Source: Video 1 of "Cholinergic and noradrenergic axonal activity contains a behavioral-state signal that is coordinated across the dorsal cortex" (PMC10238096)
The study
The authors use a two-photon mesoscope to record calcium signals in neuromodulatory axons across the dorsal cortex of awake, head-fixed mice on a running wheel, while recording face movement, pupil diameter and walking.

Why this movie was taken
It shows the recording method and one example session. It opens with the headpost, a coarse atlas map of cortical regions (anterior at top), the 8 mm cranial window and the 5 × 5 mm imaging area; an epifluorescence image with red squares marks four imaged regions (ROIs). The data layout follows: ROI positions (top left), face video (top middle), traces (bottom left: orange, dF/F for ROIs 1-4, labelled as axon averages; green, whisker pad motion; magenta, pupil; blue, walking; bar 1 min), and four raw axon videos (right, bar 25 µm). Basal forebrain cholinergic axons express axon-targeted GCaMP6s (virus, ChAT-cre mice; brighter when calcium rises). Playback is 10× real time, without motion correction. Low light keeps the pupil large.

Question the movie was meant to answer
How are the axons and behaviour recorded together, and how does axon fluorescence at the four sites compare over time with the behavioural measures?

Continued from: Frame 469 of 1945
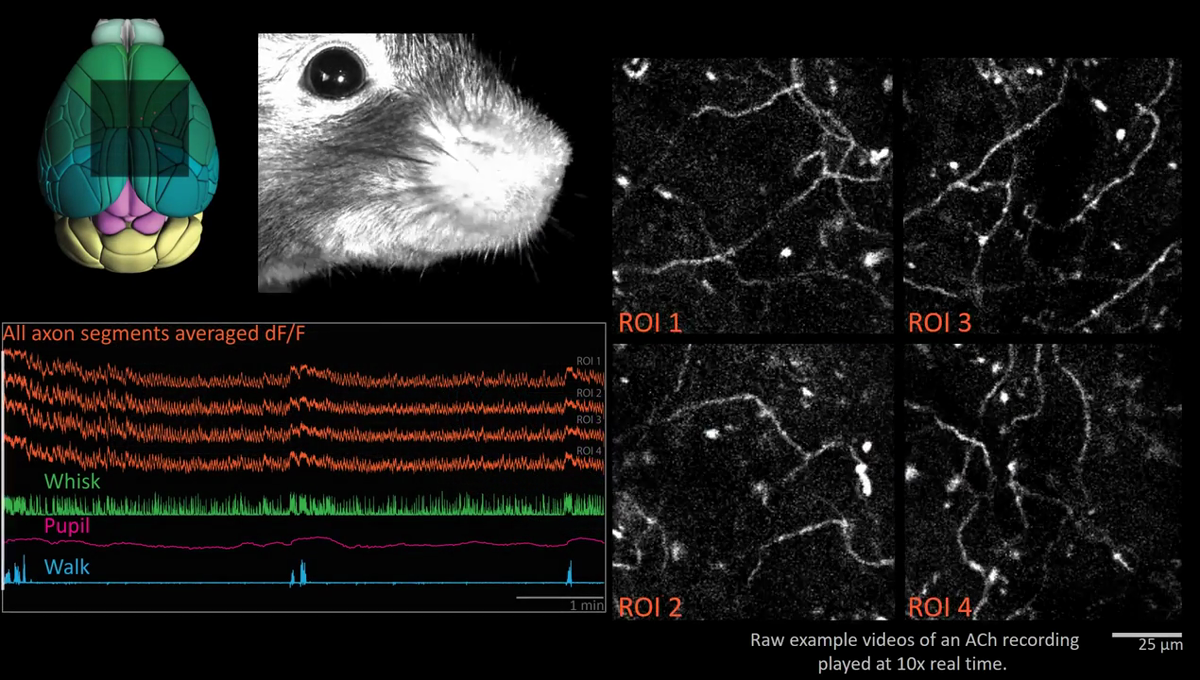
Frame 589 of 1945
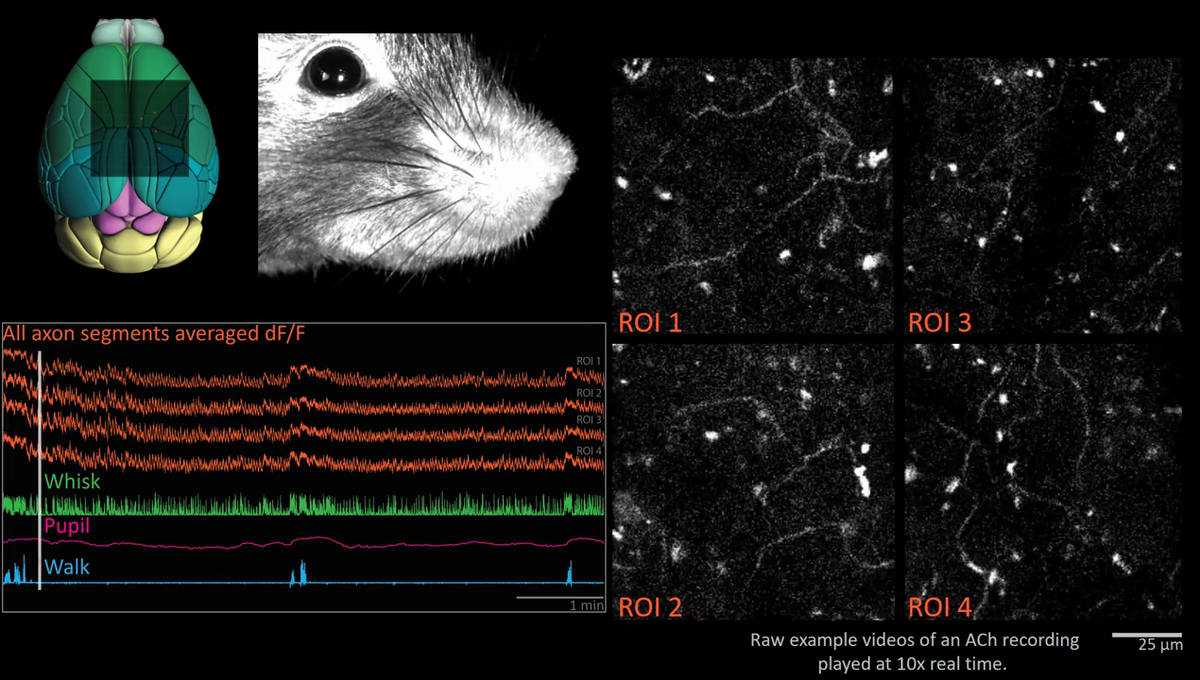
The cholinergic axons lose about half of their calcium as the mouse's first spell of walking ends. Branches stay bright at all four sites through three walking bursts and vigorous whisking. They begin to fade as the third burst stops, about 15 s into the session, and recover for a few seconds with a last facial movement and a small turn of the wheel. By now the whiskers are sharp and swept back, the wheel trace is flat, and the averages have stepped down together. Basal forebrain firing has probably dropped, so calcium entry no longer keeps pace with clearance, and acetylcholine release should fall across these sites.

The brief rebound with movement shows that the axons could still respond, which argues against bleaching as the main cause of this drop. The compact bright spots barely change in brightness while the thin axons beside them fade, so those are probably not calcium-responsive and may be autofluorescent. They do slide together, by 2-2.5 µm during walking, and only partly return as it ends, so a focus shift may contribute. At this moment fading is strongest in ROI 3, whereas the main branches in ROIs 1 and 2 remain traceable.

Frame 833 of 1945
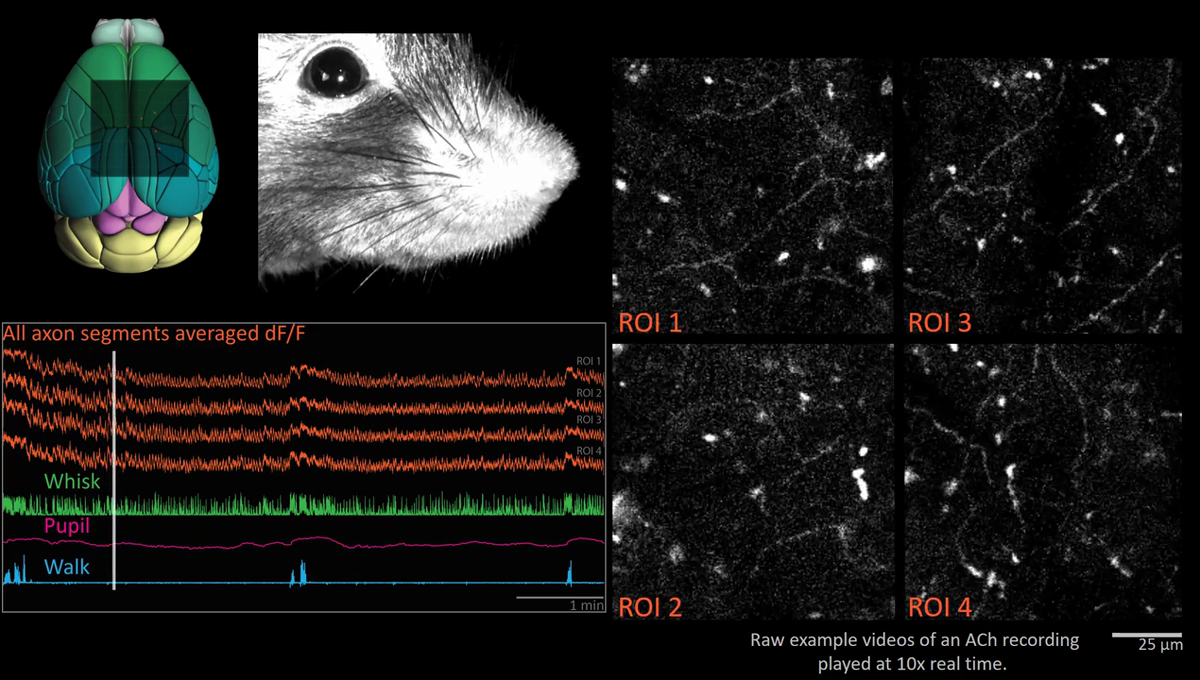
The cholinergic axons settle toward a lower calcium level over about 50 s without walking, but in waves rather than a smooth decay. For the first half they hold near half of their walking level, with repeated rebounds, then step down within about 5 s at all four sites. Small shared bumps continue on the lower baseline. Branches that had almost vanished reappear at all four sites within a second when the face moves vigorously late in the interval, fade, and return once more near its end. The bumps as a whole follow facial movement, and the pupil narrows slightly. Basal forebrain neurons are probably still firing in brief bouts linked to facial movement as arousal wanes, so walking is not required.

The repeated rebounds argue against bleaching alone, and the compact bright spots stay steady while the axons flash. The step down is less secure: the tissue slides back to its resting position at about the same time, so a change in focal depth may add to that slower loss.

The sites do not end alike. Long axons are clear again in ROI 3, so its strong fading at the start of this interval was transient, while those in ROI 2 are fainter than before.

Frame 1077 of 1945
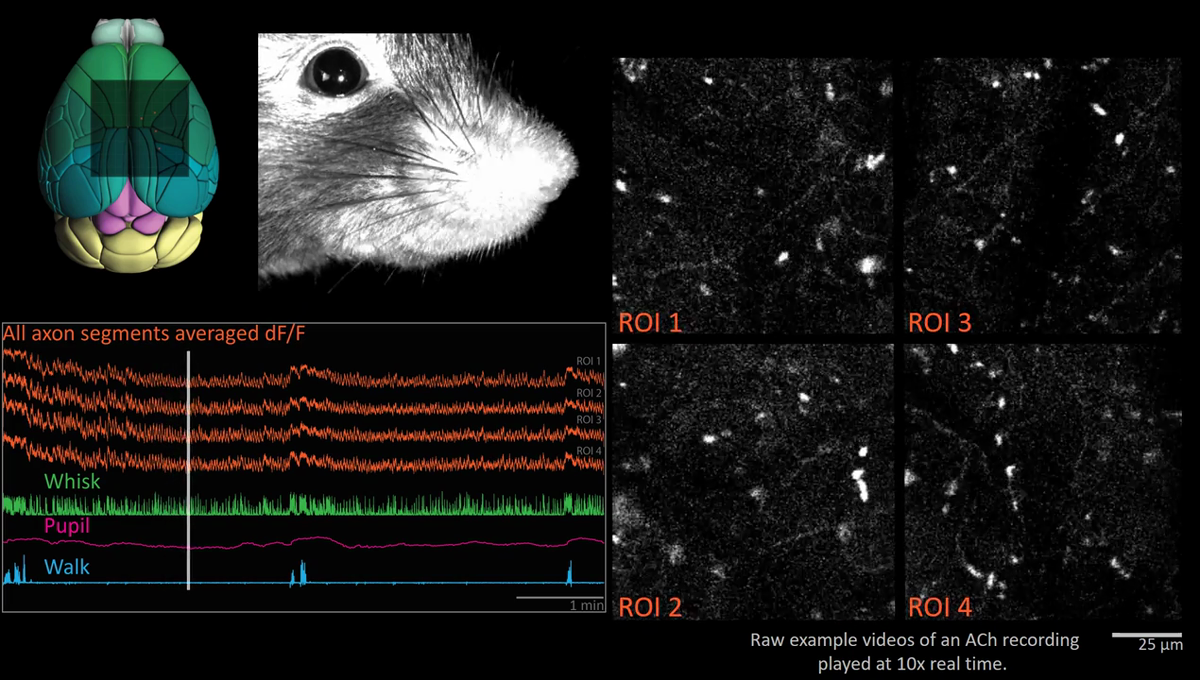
The cholinergic axons settle to their quietest level of the session so far, as the mouse stays off the wheel and its arousal ebbs. A last strong flash returns branches at all four sites about 6 s into this roughly 50 s interval, as the face moves; thin branches then fade. By its end few can be traced, while compact bright spots keep their places and most of their brightness, so lost calcium explains this better than loss of focus. Pupil size drifts to a shallow low. Basal forebrain firing has probably become sparse, letting the axons clear calcium and lowering acetylcholine release.

Firing probably has not stopped. Small ripples continue together at all four sites, tend to fall in the same second as facial movements, and are not shared by the compact spots; some branches in ROIs 1 and 3 briefly reappear near the end. The whisker pad still twitches, so brief facial movements alone do not hold axon calcium high.

The averages reach this floor about 80-90 s after the first walk. They then flatten rather than keep falling, and return to a similar level after the second walk, so bleaching is an unlikely main cause.

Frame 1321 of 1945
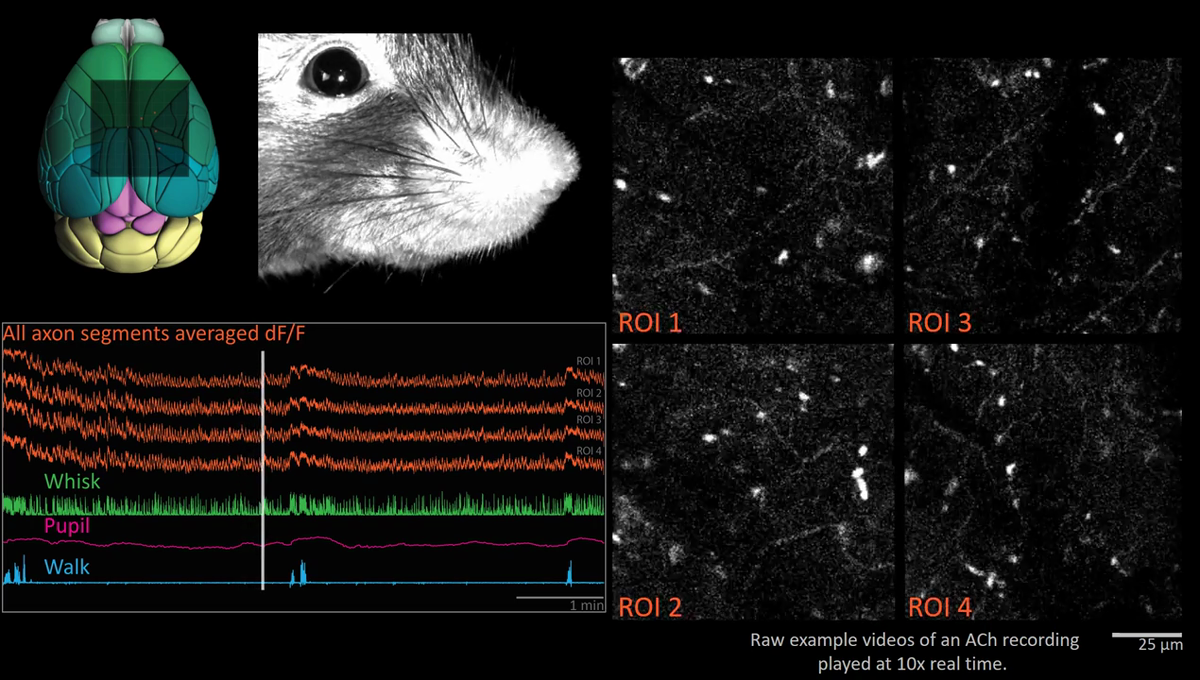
The cholinergic axons are rousing from their quiet floor in brief, shared episodes, although the mouse does not walk during these roughly 50 s. Branches first become sparser still. Partway through, thin axons reappear at several sites, most clearly in ROIs 1 and 3; they fade, then return by the end. Basal forebrain neurons probably fire short bursts as the face moves: the whiskers change position repeatedly and the pupil recovers slightly from its low. Each burst would briefly raise axonal calcium and favour acetylcholine release, but between bursts clearance brings it back, so the averages show only ripples on a nearly flat baseline.

The playback now reaches the small bump before the second walk. Whisker pad movement begins, and over the next second or two axons brighten at all four sites while the wheel stays still, supporting a real rise linked to facial movement without locomotion. The tissue stays within about 0.3 µm of its resting position, so sideways movement cannot explain it. The gain is uneven, however: ROI 3 branches stay sharp while part of ROI 4's main branch weakens again within a second and a dark, probably vascular, gap is clear beside it, so a small focus shift may contribute.

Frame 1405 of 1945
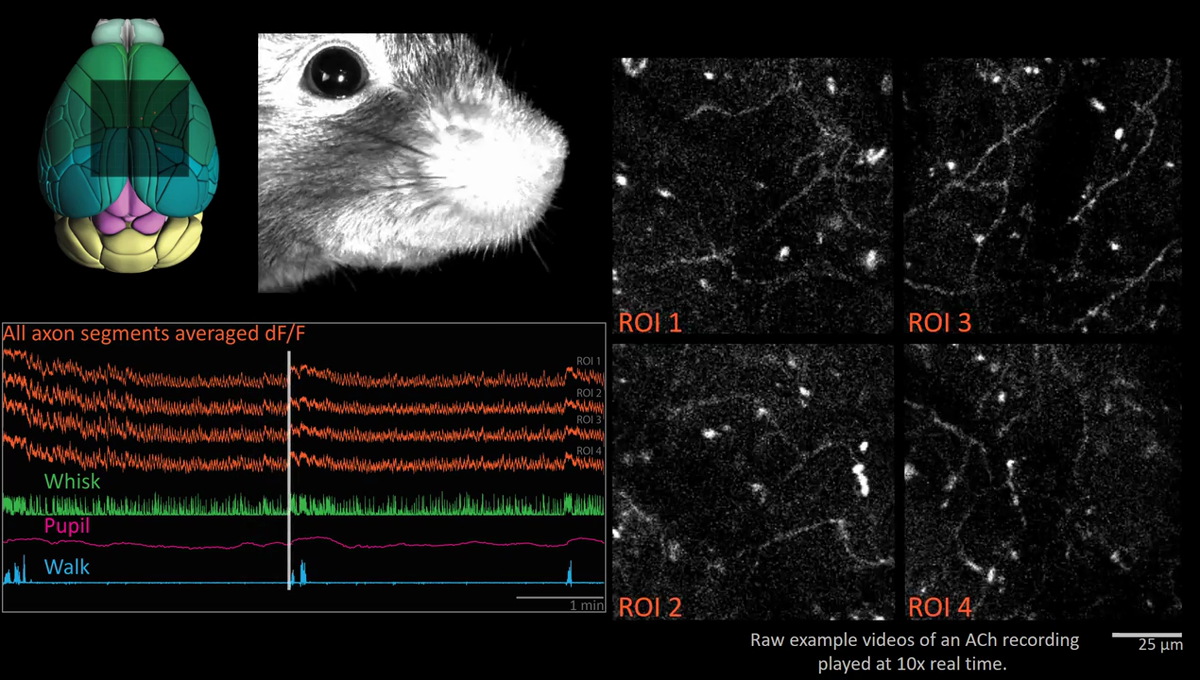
The cholinergic axons switch from near-silence to strong, shared activity as the second walking bout begins. After the small bump, their branches fade within about 3 s and stay mostly faint, with brief flickers. One flicker shows thin axons at all four sites while the face still looks settled, and it is gone again within a second. About a second later the nose pulls back and the whisker pad starts to move, and in that same sample long continuous branches stand out at all four sites. By now the whisker pad has bunched and the whiskers blur.

Basal forebrain neurons have probably gone from isolated bursts to a stronger barrage, so spikes load calcium along whole branches faster than it is cleared, favouring widespread acetylcholine release. In other work cholinergic axon activity rises before walking onset (PMC5105162). Here the lasting rise starts with the facial movement, within about a second, and the earlier flicker resembles others that led to no walk.

The tissue slides by about 1.5 µm as the mouse moves, and ROI 4's compact spots dim by up to a fifth, so focus changes contribute there. They cannot explain axons brightening at every site while spots do not. The pupil trace is only starting to climb.

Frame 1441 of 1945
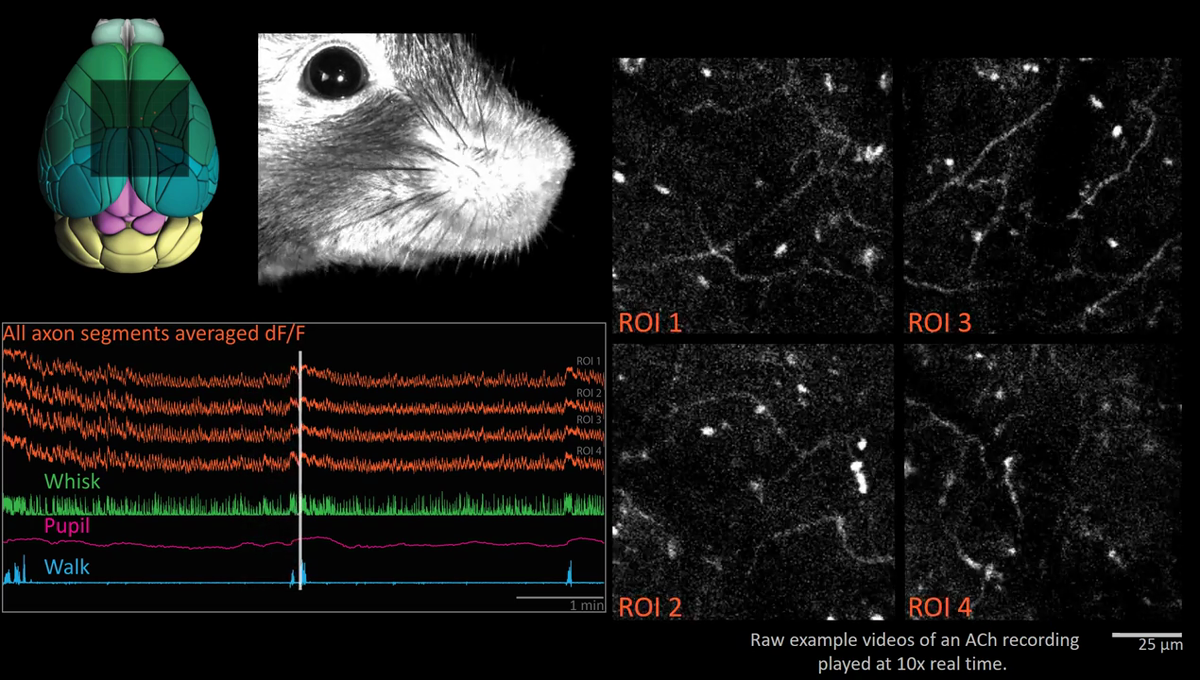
The cholinergic axons fall quiet and recover within about 7 s, matching the pause between the two walking bursts. After the first burst, the whiskers settle into a swept-back posture and thin branches dim at all four sites within about 2 s, losing about half of their brightness in ROIs 1 and 3. Branches then return in the same second as the whisker pad begins to shift again, and by the start of the second burst long segments are distinct, including ROI 1's lower fork. Basal forebrain firing probably dropped as movement paused, letting axons clear part of their calcium, then resumed and reloaded them. Acetylcholine release may thus follow movement over seconds while slower arousal persists, with the pupil staying wide.

The raw axons therefore support the notch seen in the averages. The tissue holds one displaced position, about 1.4 µm from rest, while the axons dim, and the compact spots do not dim with them, so movement is unlikely to cause the dip. It slides a further micrometre as the second burst starts, so focus changes probably add to the uneven recovery, with some upper ROI 1 branches remaining fainter.

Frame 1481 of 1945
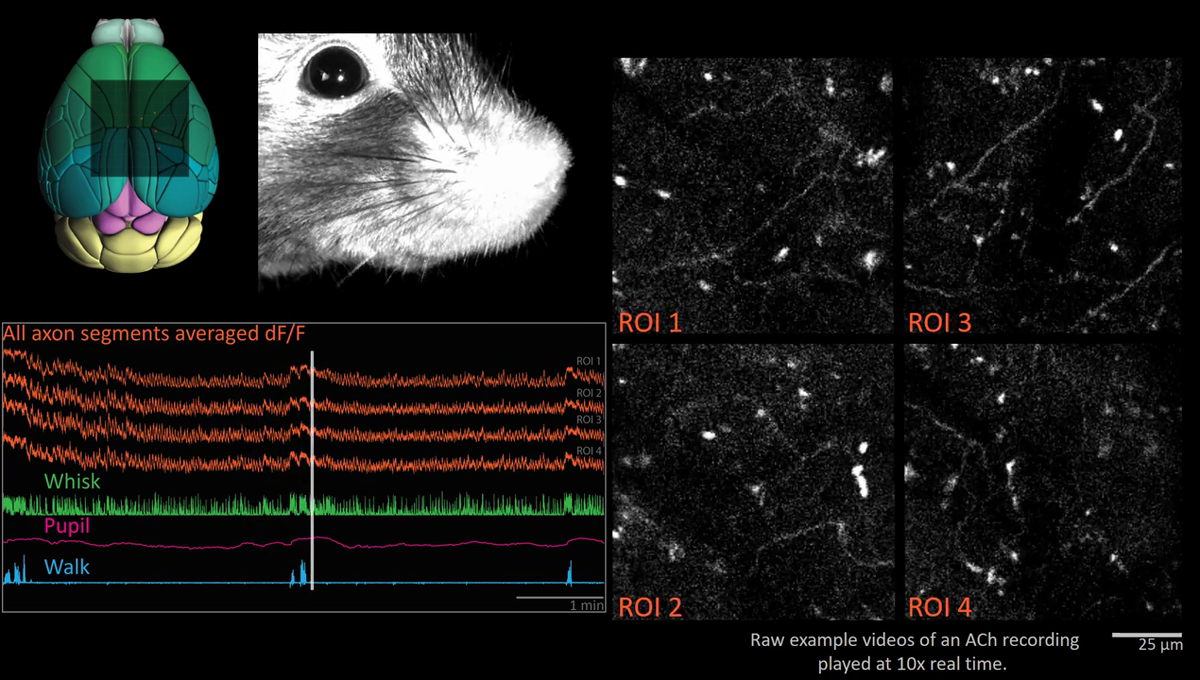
The cholinergic axons pass from the peak of the second walking response into its slow decline. Over about 8 s the second burst runs and ends. Long branches stay visible at all four sites during the burst, then become patchier, with ROI 1's lower fork and parts of ROI 4 weakening. The whiskers settle within about 3 s of the burst's end, and axons dim with them. The whisker pad then moves vigorously again without walking, and branches partly recover over the next few seconds before dimming. Basal forebrain firing has probably slackened as walking ended but still comes in bouts with facial movement, because the averages remain well above their floor and long axons are clear in ROI 3. Acetylcholine release therefore probably tapers unevenly rather than switching off.

The pupil is only now near its broad peak, while the axon averages have already turned down. Axon calcium thus peaks before dilation here, which fits the slower build-up noted earlier, although the iris muscles are themselves slow.

Neighbouring branches in ROI 1 fall and recover largely together, which fits shared firing. The tissue is also sliding back from about 2.7 to 1.3 µm off its resting position, so a focus shift may add to the loss, especially in ROI 4.

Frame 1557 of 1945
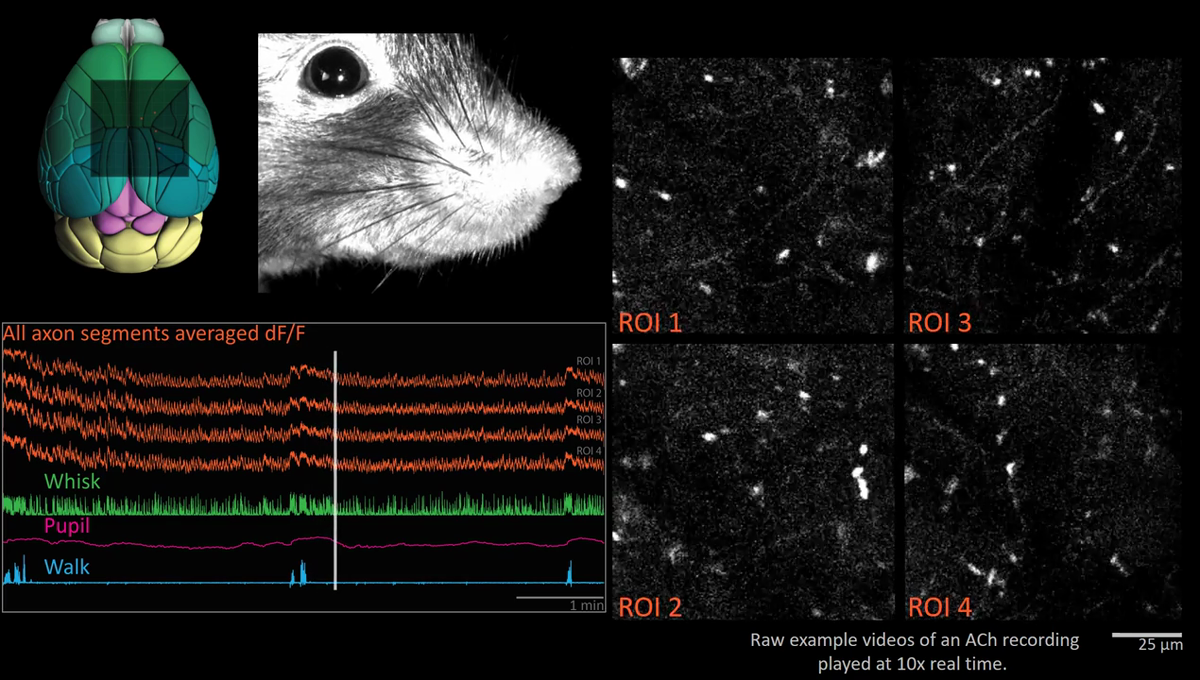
The cholinergic axons lose most of their remaining walking-related calcium over about 16 s, but a short burst of activity interrupts the decline. Branches first dim at several sites, with ROI 3's long axons persisting best. About 8 s in, as the face shifts, branches reappear at all four sites, including ROI 1's lower fork. Within roughly 3 s they fade again, while the whiskers become sharp and the nose and lower face settle into a new posture. Basal forebrain neurons probably fired briefly with this facial movement, since the wheel stayed still, and acetylcholine release probably rose with it.

The slow tail may therefore partly consist of diminishing movement-linked bursts, not just slow clearance. Whisker pad motion in the traces stays dense until about 18 s after walking ends, and the averages reach their floor a few seconds later. The pupil trace is only starting to descend, so it lags this fall too. Compact spots hold their brightness, favouring calcium loss. The tissue, however, creeps back toward its resting position over the same seconds, so a slow change of focal depth could account for some of the smooth part of the decline, but hardly for the abrupt rebound.

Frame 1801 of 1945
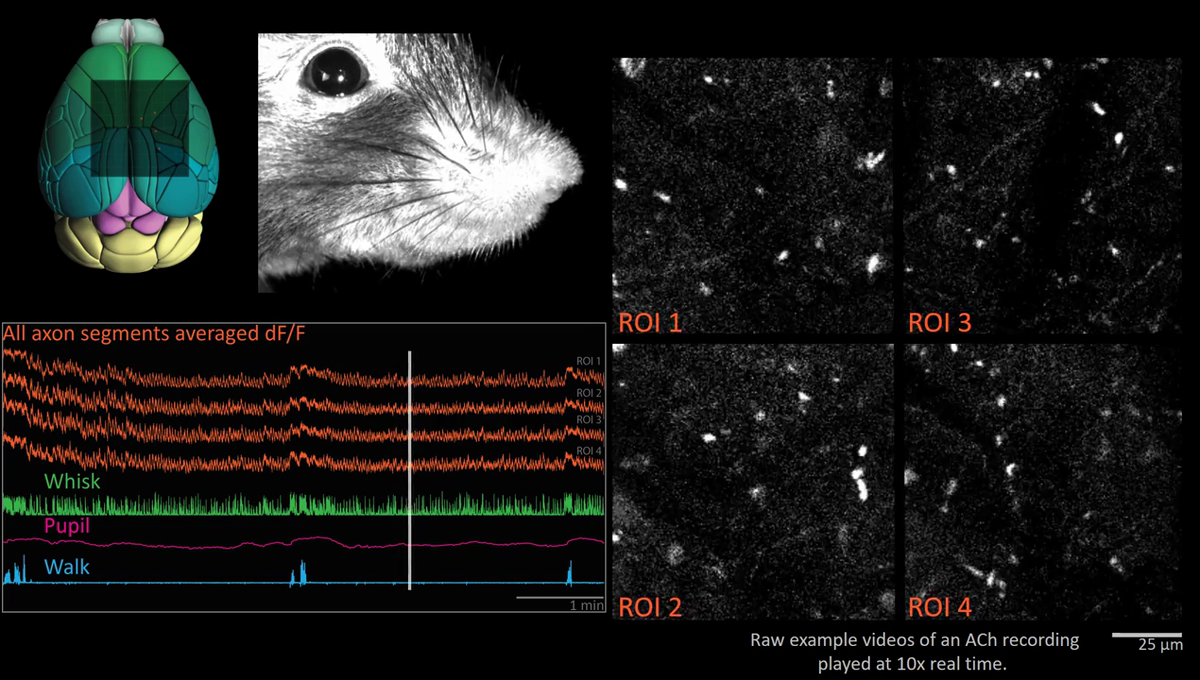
The cholinergic axons are back close to their quiet floor, which the averages reach roughly 20-25 s after the second walk ends, while the mouse stays off the wheel for all of this interval of about 50 s. Thin branches reappear early in ROIs 1 and 3, become sparse at all four sites by the middle, return at several sites, then fade again. Basal forebrain neurons probably fire brief bursts separated by enough quiet for calcium to clear, so acetylcholine release is intermittent rather than absent. The whisker pad keeps twitching, and in the traces the small axon ripples tend to fall in the same second as its movements, so most bursts are probably linked to facial movement, although not every twitch brings one.

The pupil narrows quickly in the first 10-15 s and then levels near a shallow low, so arousal ebbs just behind the last of the axonal decline. The floor comes sooner than the 80-90 s seen after the first walk, perhaps because this bout was shorter and started lower, though early bleaching may have lengthened that decline. Compact spots persist, but broad hazy patches stand out in ROI 2, so a small focus shift may add to the branch loss there.

